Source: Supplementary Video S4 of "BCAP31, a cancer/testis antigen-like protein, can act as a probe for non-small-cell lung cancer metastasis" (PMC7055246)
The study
The authors lower or raise the level of BCAP31, a protein of the endoplasmic reticulum, in three human lung cancer cell lines (A549, PLA-801D, GLC-82) and compare cell behaviour with matched controls.

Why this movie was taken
It is one of 23 recordings, one per cell group. By the supplement's list, this one is AN', the A549 negative control for transient BCAP31 overexpression by plasmid (Lipofectamine 3000). Living, unlabelled cells were imaged by digital holographic microscopy (HoloMonitor M4, 635 nm laser). It is a single panel, a tilted 3D-style view of the culture surface. Grey level is optical thickness, not a fluorescent marker: the vertical bar runs from 0 (black) to 14 µm (white). Horizontal scale bar 200 µm. The methods state imaging every 15 min for 96 h; no clock is printed, and it is unsure whether the movie covers the whole period.

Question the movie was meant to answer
How do these control cells move, and how do their area, shape and optical thickness behave over time?

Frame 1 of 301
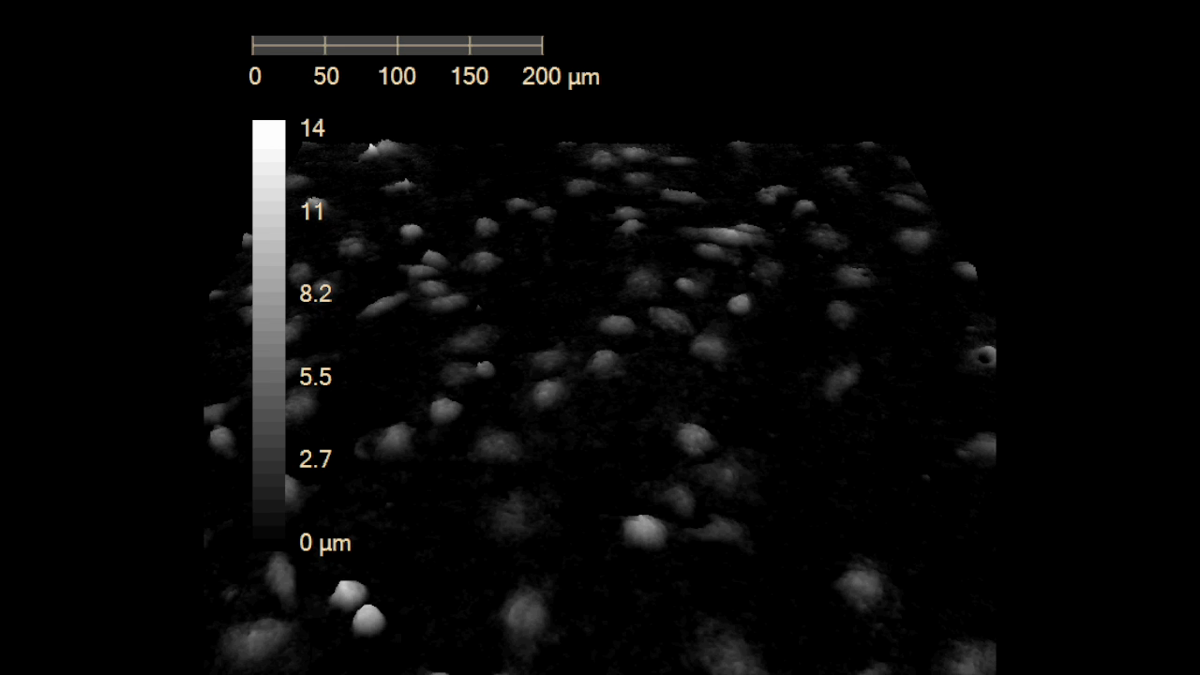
These are A549 cells, a human lung adenocarcinoma line, living as single adherent cells on plastic. Each cell grips the surface through integrin adhesions, while actin pushes out thin lamellae and actomyosin tension sets how flat or domed the body is. Cells normally flatten between divisions, round up for mitosis, then respread, and migrate by cycles of protrusion and retraction. BCAP31 sits in the ER membrane, where other work links it to membrane-protein export and quality control and to apoptosis signalling. These cells are the negative control for its overexpression, so they should show baseline motility and shape, including any effects of the transfection itself.

The culture is now sparse, with scattered cells, a few loose clusters and much open surface to move into or fill by division. Most cells are attached and partly spread: they form low, mid-grey domes, probably thickest over the nucleus, with margins that fade out because thin lamellae add little optical thickness. Some are elongated, which suggests polarity, though the tilt also foreshortens distant cells. A few are compact and much thicker, including a touching pair in the foreground. These may be recently divided daughters, or cells that are rounded because they are poorly attached or stressed; later respreading or loss would help distinguish these.

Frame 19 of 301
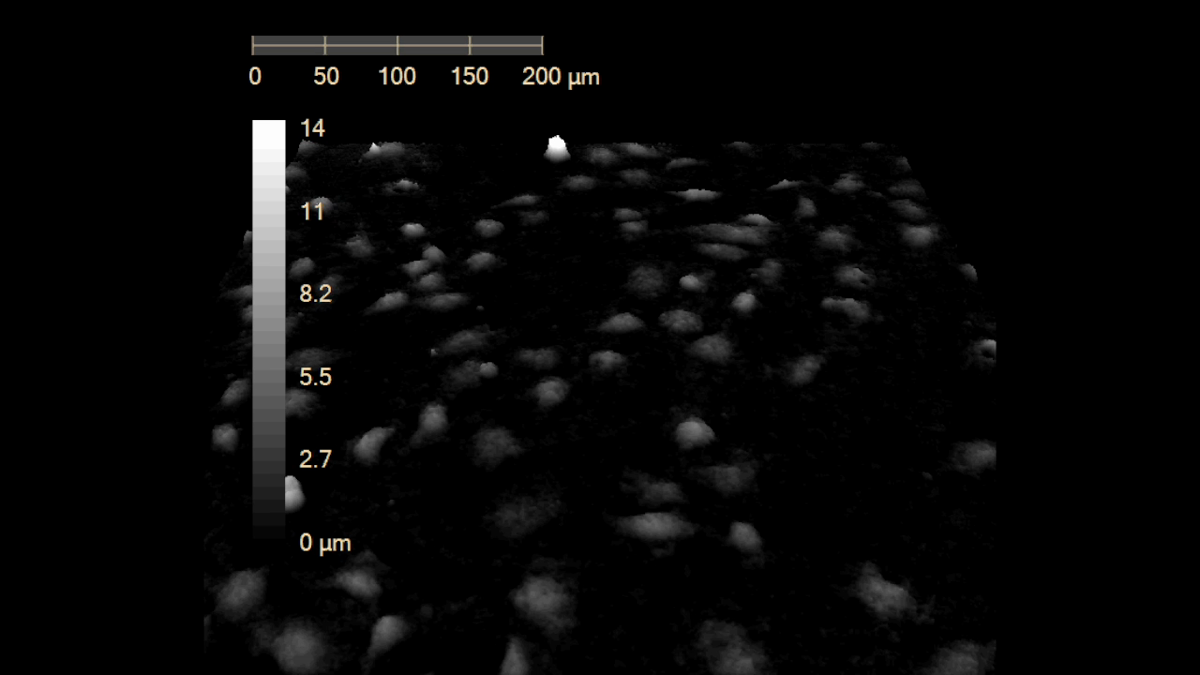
The thick touching pair in the foreground has flattened into two lower, separate cells with drawn-out margins. This supports the reading of them as new daughters: after division, actomyosin tension relaxes and integrin adhesions re-form, so the cells respread. Most of the drop in thickness came early, followed by slower separation. The thick single cell near the centre foreground likewise flattened and lengthened, so its rounding was temporary too.

Elsewhere, a cell partly hidden by the thickness bar rounded up where a lower cell had been and now looks two-lobed, suggesting mitosis and perhaps cleavage. A very thick body also appeared at the far edge; it could be a mitotic cell or a loosely attached one that drifted in.

Other cells crawl modestly, one moving about a cell length across open surface. Another lost its thin curved lamella and became compact and elongated, as expected of retraction. These controls are therefore motile, apparently dividing, and most remain attached.

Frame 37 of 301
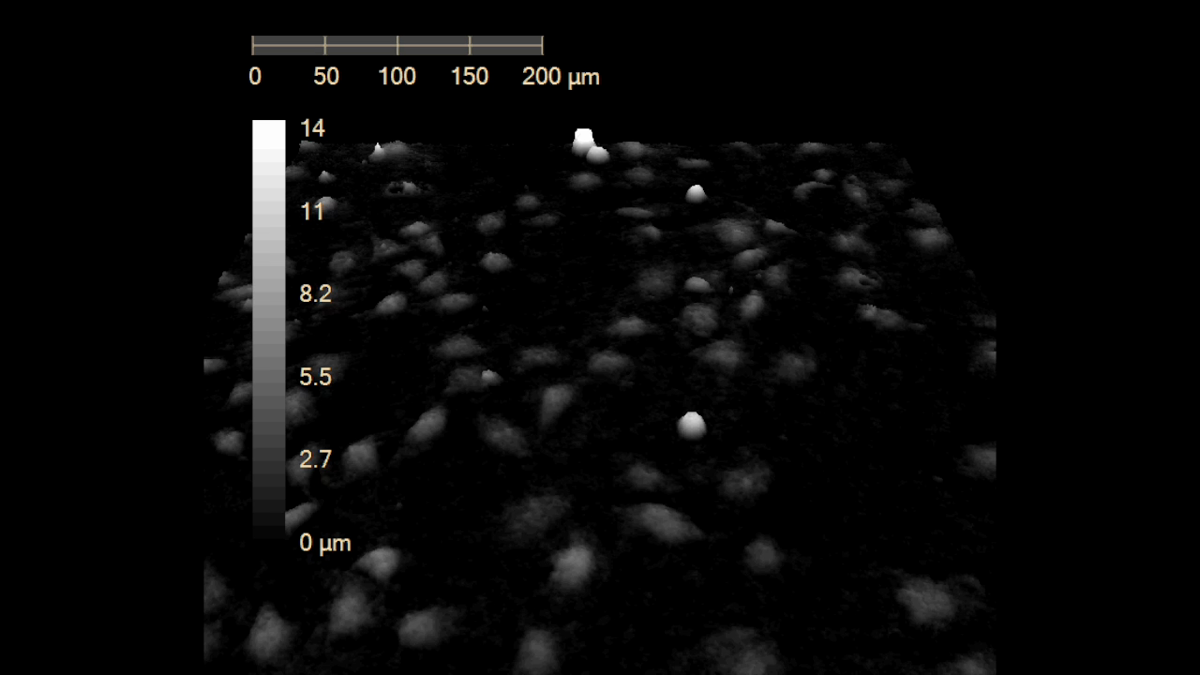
The control population is cycling: one cell in the near-left foreground goes through a whole division in this interval. A spread cell rounds into a thick dome, becomes two touching thick bodies, and by now low, spread cells lie there, probably its daughters. Cortical actomyosin tension and osmotic swelling probably drive the rounding, before a contractile ring cleaves the cell and adhesions rebuild. The two-lobed cell beside the thickness bar also separated into two and flattened, supporting the earlier suggestion of cleavage.

Two more cells, in the central foreground and the far field, have become compact and much thicker. They are probably entering mitosis, though detachment remains possible.

The very thick far-edge body never respread, shifted position and now touches a smaller round body. Such persistence makes ordinary mitosis less likely than a loosely attached or dying cell, but delayed division is possible. Nearby, a long thin process shortened as its cell became compact, consistent with tail retraction during migration.

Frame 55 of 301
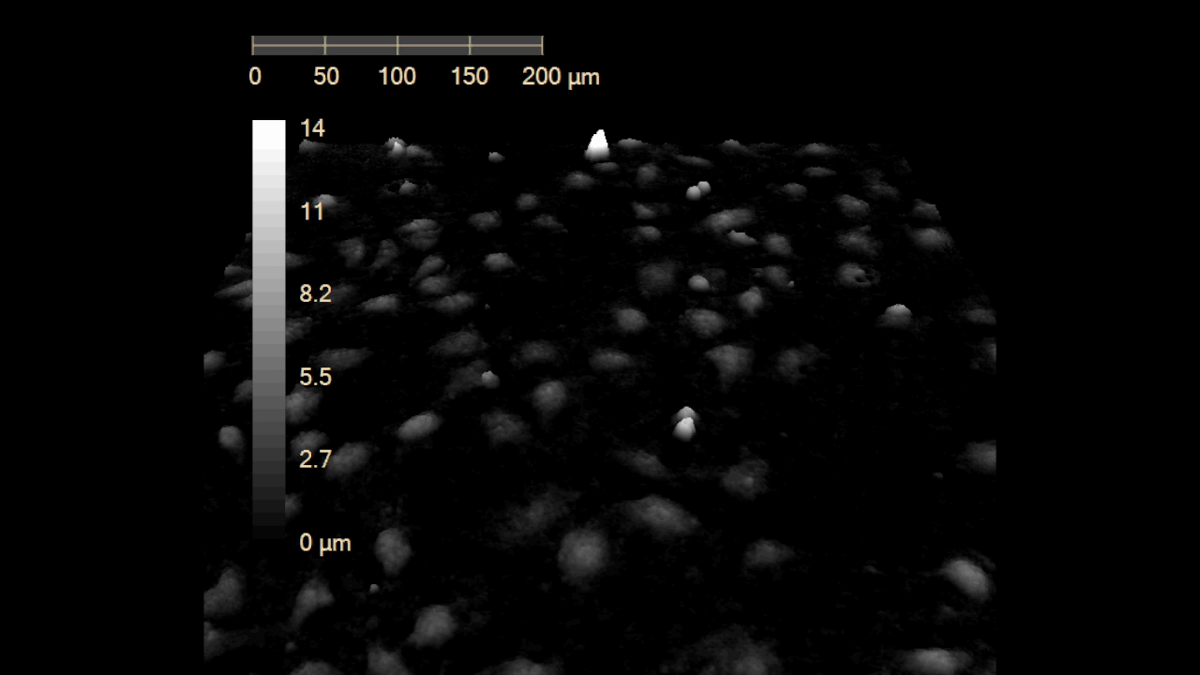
Both compact cells flagged last time were in mitosis: each has now split into two touching bodies smaller than the mother, which makes detachment an unlikely explanation. The far-field cell was two-lobed first; the central foreground cell stayed a single thick dome for longer, then cleaved. Its daughters are still thick and in contact, though they have shifted around each other, probably because their adhesions are still weak. The movie advances in steps, so the duration of cleavage itself is not resolved.

On the right, an elongated cell pulled in its thin process and became a compact, thicker dome. This could be tail retraction or the start of mitotic rounding. A cell in the right foreground extended into a tapered shape as it moved outward, then shortened, consistent with protrusion followed by rear retraction.

The very thick far-edge body persists while its smaller neighbour has flattened to a low profile, perhaps by spreading. Thus the neighbour looks viable, while the thick body remains unexplained.

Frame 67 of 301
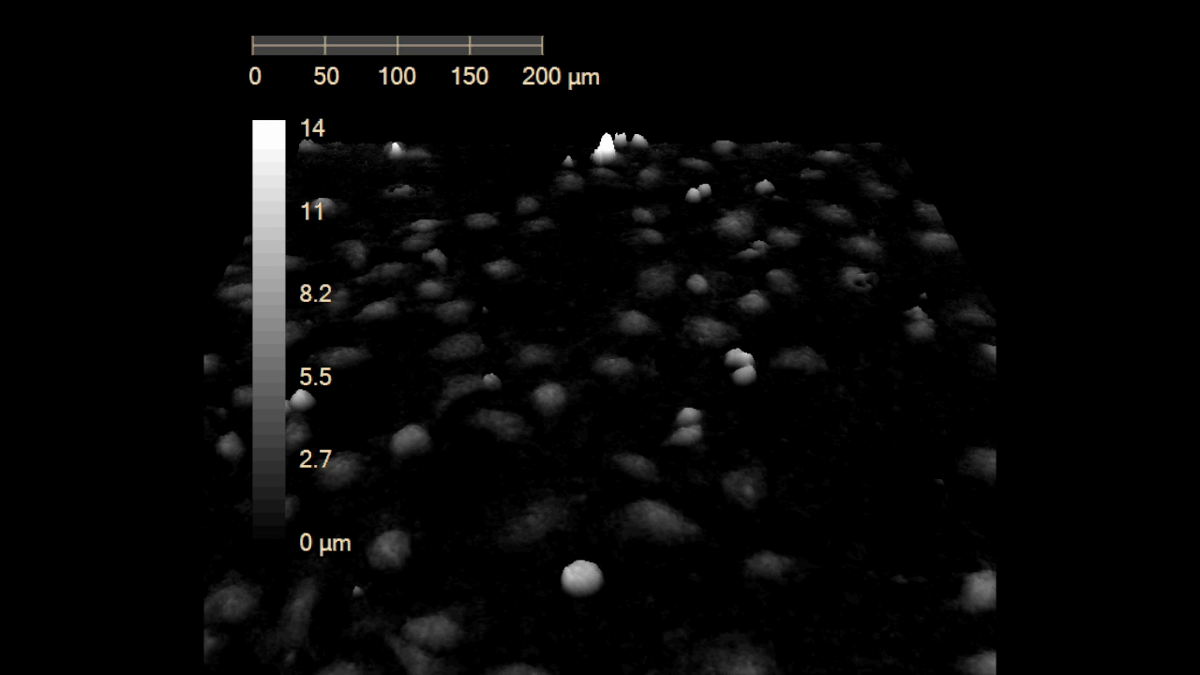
A cell in the middle of the field, near the earlier dividing pair, completes the visible part of mitosis here: its broad, tapered body rounds into a tall dome, then becomes two touching thick bodies. Rounding shrinks its footprint as it thickens, so area and thickness change together without implying growth. A large spread cell in the near foreground draws in its margin more gradually, then becomes a sharp-edged dome about 22 µm wide, with its optical thickness roughly doubled to 10 µm, probably entering mitosis. A cell beside the thickness bar rounds into a dome, then is replaced by a smaller thick body with a second one against it, so it probably cleaved too.

The earlier central foreground daughters are lower, and one extends a thin margin, as expected when adhesions rebuild. The far-field pair remains compact and touching, so respreading varies between cells.

The compact cell on the right resolves into a small thick body behind a lower, spreading one. A small body riding on a neighbour, or a very unequal division, fits this better than simple retraction. The thick far-edge body persists; beside it a cell thickened and two small bodies now sit there, possibly daughters, though drifting cells would look similar.

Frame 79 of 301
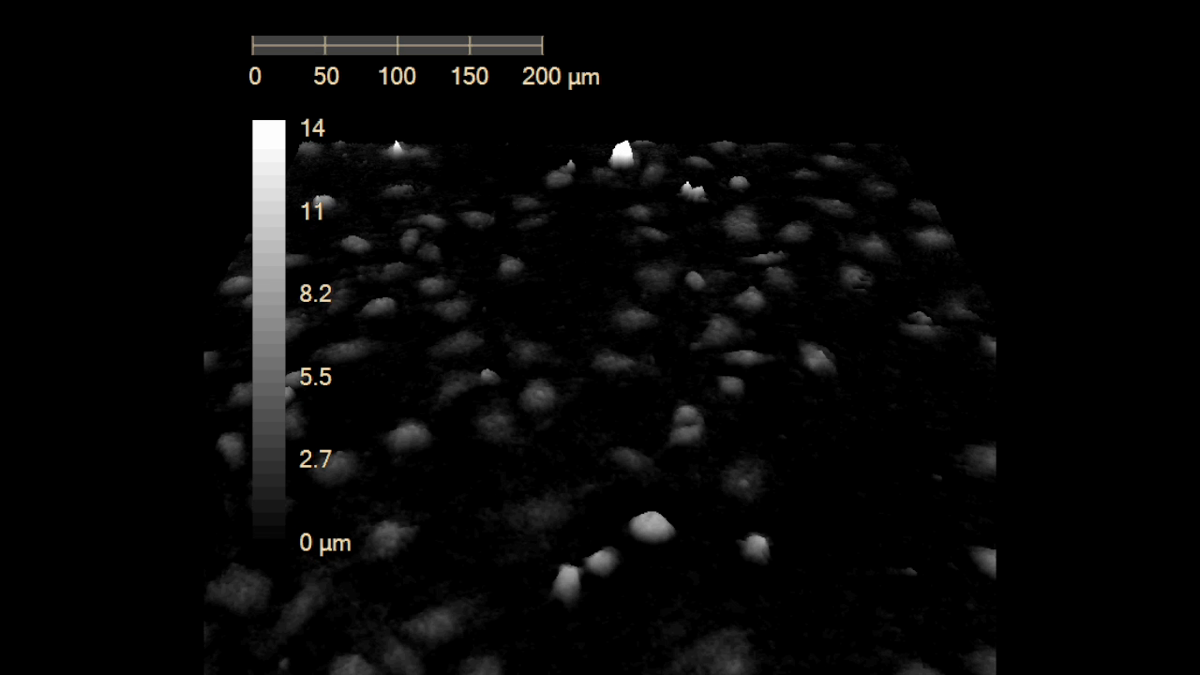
The near-foreground dome was indeed mitotic: it stays round and thick for most of the interval, then is replaced by two smaller bodies, already drawn out and barely touching. Its broad neighbour stays spread until late, then contracts into a compact, thick dome, probably the next cell to enter mitosis. A smaller cell to its right also shortens and thickens, but this could be simple retraction.

The mid-field daughters separate and lower early. One then flattens into a thin spindle while its sister stays compact, so even sisters rebuild adhesions at different rates. The central foreground pair, born earlier, remains in contact and only slowly loses height, perhaps held together by cell–cell adhesion.

The far-field pair has not respread; it has become jagged and locally thicker. Blebbing or death of the daughters is possible, but phase errors at steep edges could also produce such peaks. The thick far-edge body shifts again without flattening, still favouring weak attachment.

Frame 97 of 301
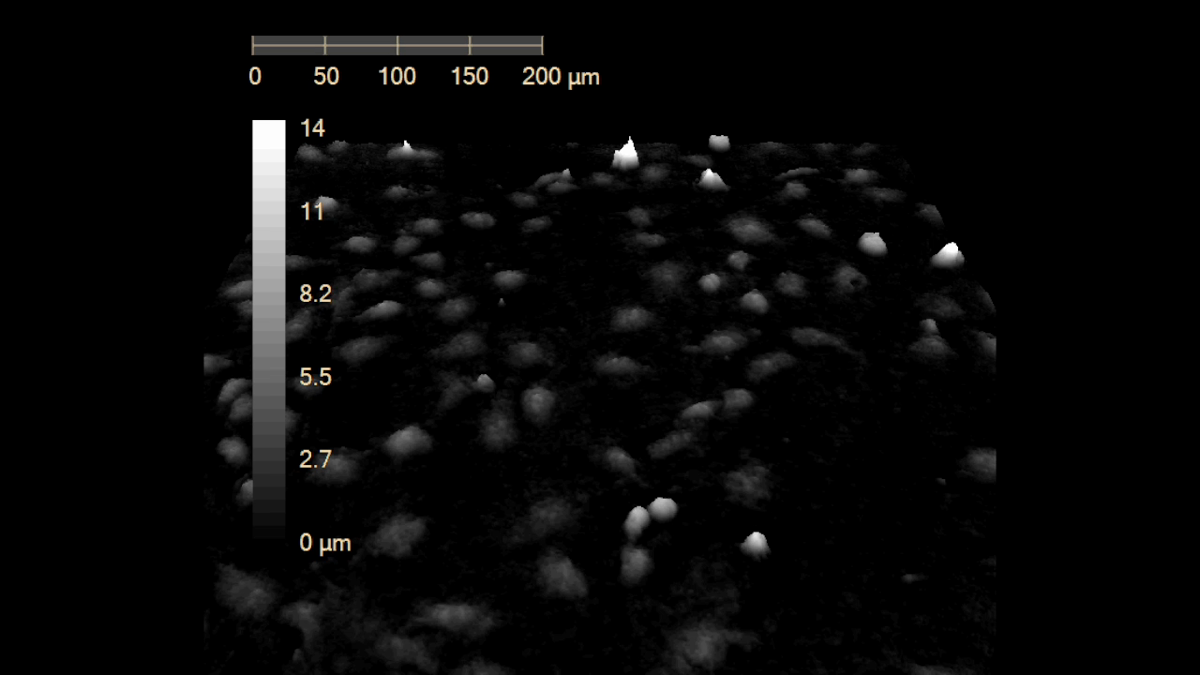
The population keeps cycling: the broad near-foreground neighbour was mitotic, as suspected. It rounds further and stays a single dome for about half the interval, then cleaves into two touching bodies that are still thick. The sisters from the previous division there flatten and move apart; one now sits against the newborn pair. The smaller cell to the right stays compact and undivided, so mitotic delay, retraction or stress remain possible.

In the far field, a cell left of the persistent thick body rounds, becomes two bodies and flattens, probably a quick division. Two low cells near the right edge round up one after the other, and another thickens at the far edge; all are probably entering mitosis.

The central foreground daughters finally separate and elongate, so their contact was temporary. Further right, a compact cell spreads into a long, low spindle, as expected of polarized protrusion. The jagged far-field pair is no longer two separate bodies. A round neighbour, which had been closing in, vanishes as a distinct cell early on, and one tall, jagged clump with a low flank stands between their old positions. The neighbour probably ran into the pair, and the clump has not respread, which keeps damage or weak adhesion plausible.

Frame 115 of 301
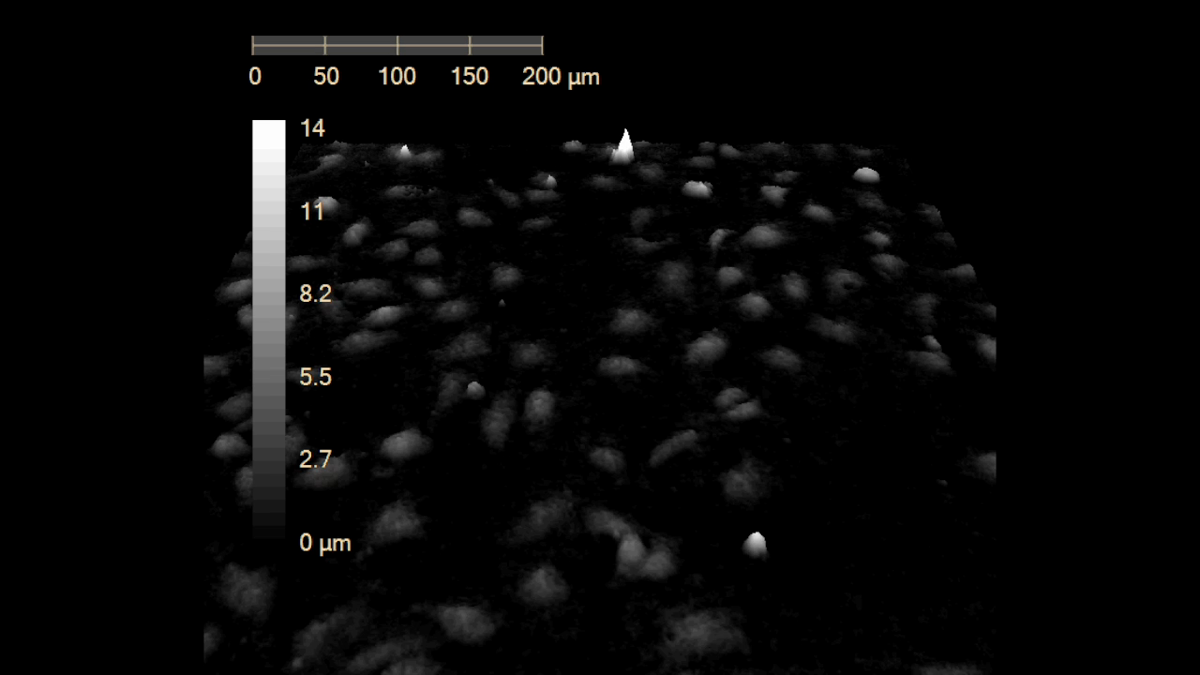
The right-side cells flagged last time were mostly in mitosis. One stays a single dome, splits into two touching thick bodies, then becomes two low, separate cells. The thickened far-edge cell also becomes two bodies and flattens. The thick right-edge cell is replaced by lower cells; it probably divided too, but its cleavage falls between updates.

The near-foreground newborn daughters respread out of step: one first flattens and sends out a broad curved lamella while its sister stays domed, then both are low and still touch a neighbour. Asynchronous adhesion rebuilding would explain this. By contrast, the compact cell to their right remains thick and undivided while neighbours finish division, so simple retraction now seems less likely than mitotic delay or stress.

The far-field clump loses its tallest spike but stays compact, thick and lobed, without spreading margins. Lower peaks alone do not show recovery, because phase errors at steep edges could have made them. A far-right cell has newly thickened, perhaps entering mitosis. In the mid-field, two touching cells slide into closer contact and a spindle-shaped one shortens, consistent with ongoing migration.

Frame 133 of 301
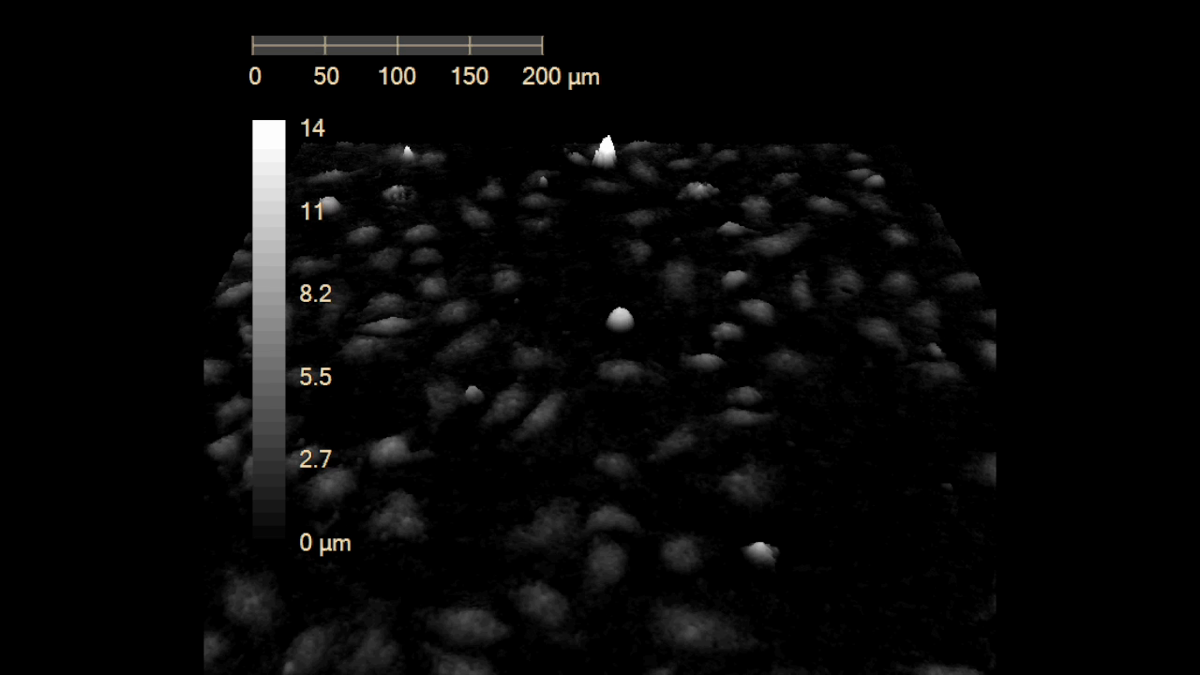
Division continues in these controls, and one mid-field cell passes through its visible stages here: it contracts from a low, spread shape into a tall dome, cleaves into two touching bodies, and now its daughters are lower and apart, so adhesion rebuilding began soon after cleavage. Its left neighbour thickens gradually, then becomes a sharp-edged dome, probably entering mitosis. The thickened far-right cell also splits in two and lowers, confirming that it was mitotic.

The compact near-foreground cell loses height and gains an uneven margin with small protrusions but does not divide. It may be trying to respread after a mitotic delay, or blebbing under stress.

Its neighbours, the recent daughters and the older cell touching them, pull apart into separate cells, consistent with migration breaking weak contacts. The two mid-field cells that had slid together now lie side by side with a clear gap, so that contact was brief too. The thick far-edge body drifts again without flattening, still favouring weak attachment.

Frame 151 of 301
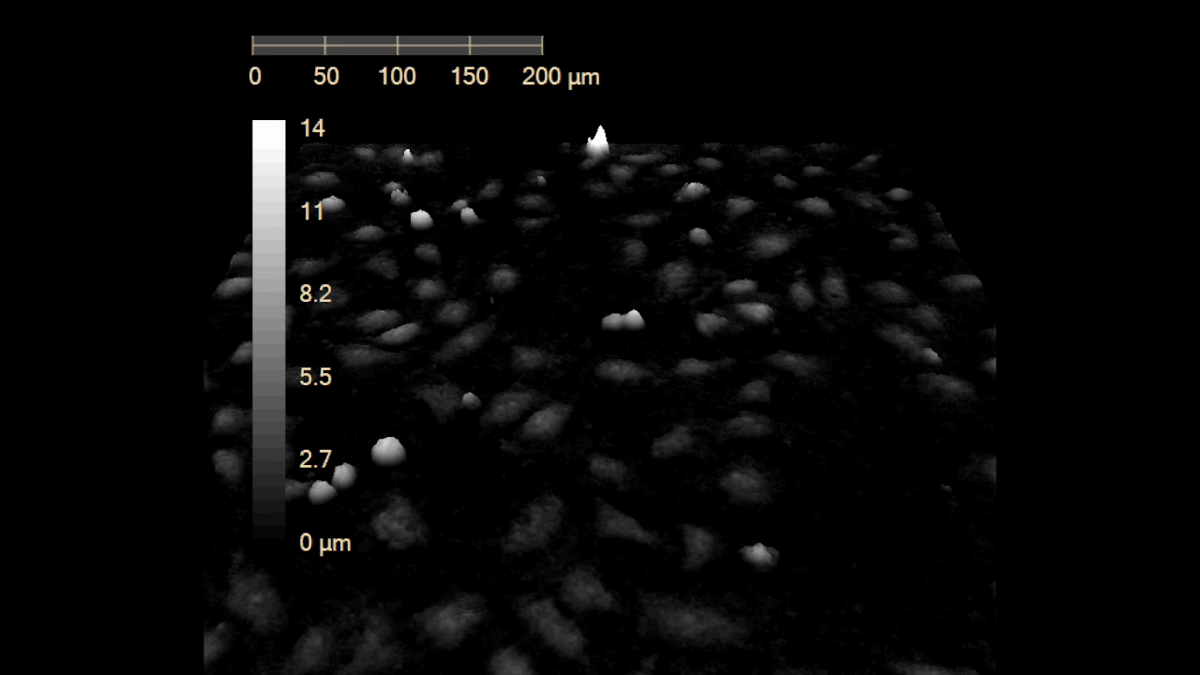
Division now comes in a local burst. The sharp-edged mid-field dome was mitotic: it stays single for most of the interval, then cleaves into two touching, still-thick bodies. Beside the lower thickness bar, a low cell rounds early, stays domed, then splits; its neighbour stays spread until late and then becomes a dome, probably the next to enter mitosis. In the far-left field, two cells round at about the same time. One becomes lobed before two small, uneven bodies replace it, and the other ends as two as well; a third nearby cell thickens gradually into a dome. Asynchronous cycles could overlap like this by chance, though neighbours may also share ancestry.

In the near foreground, one cell briefly stretches a thin process toward its neighbour, then loses it and moves outward, as expected of tail retraction. The compact cell beyond still neither divides nor respreads, so its apparent flattening was not a recovery; prolonged arrest or stress now seems likelier. The thick far-edge body persists.

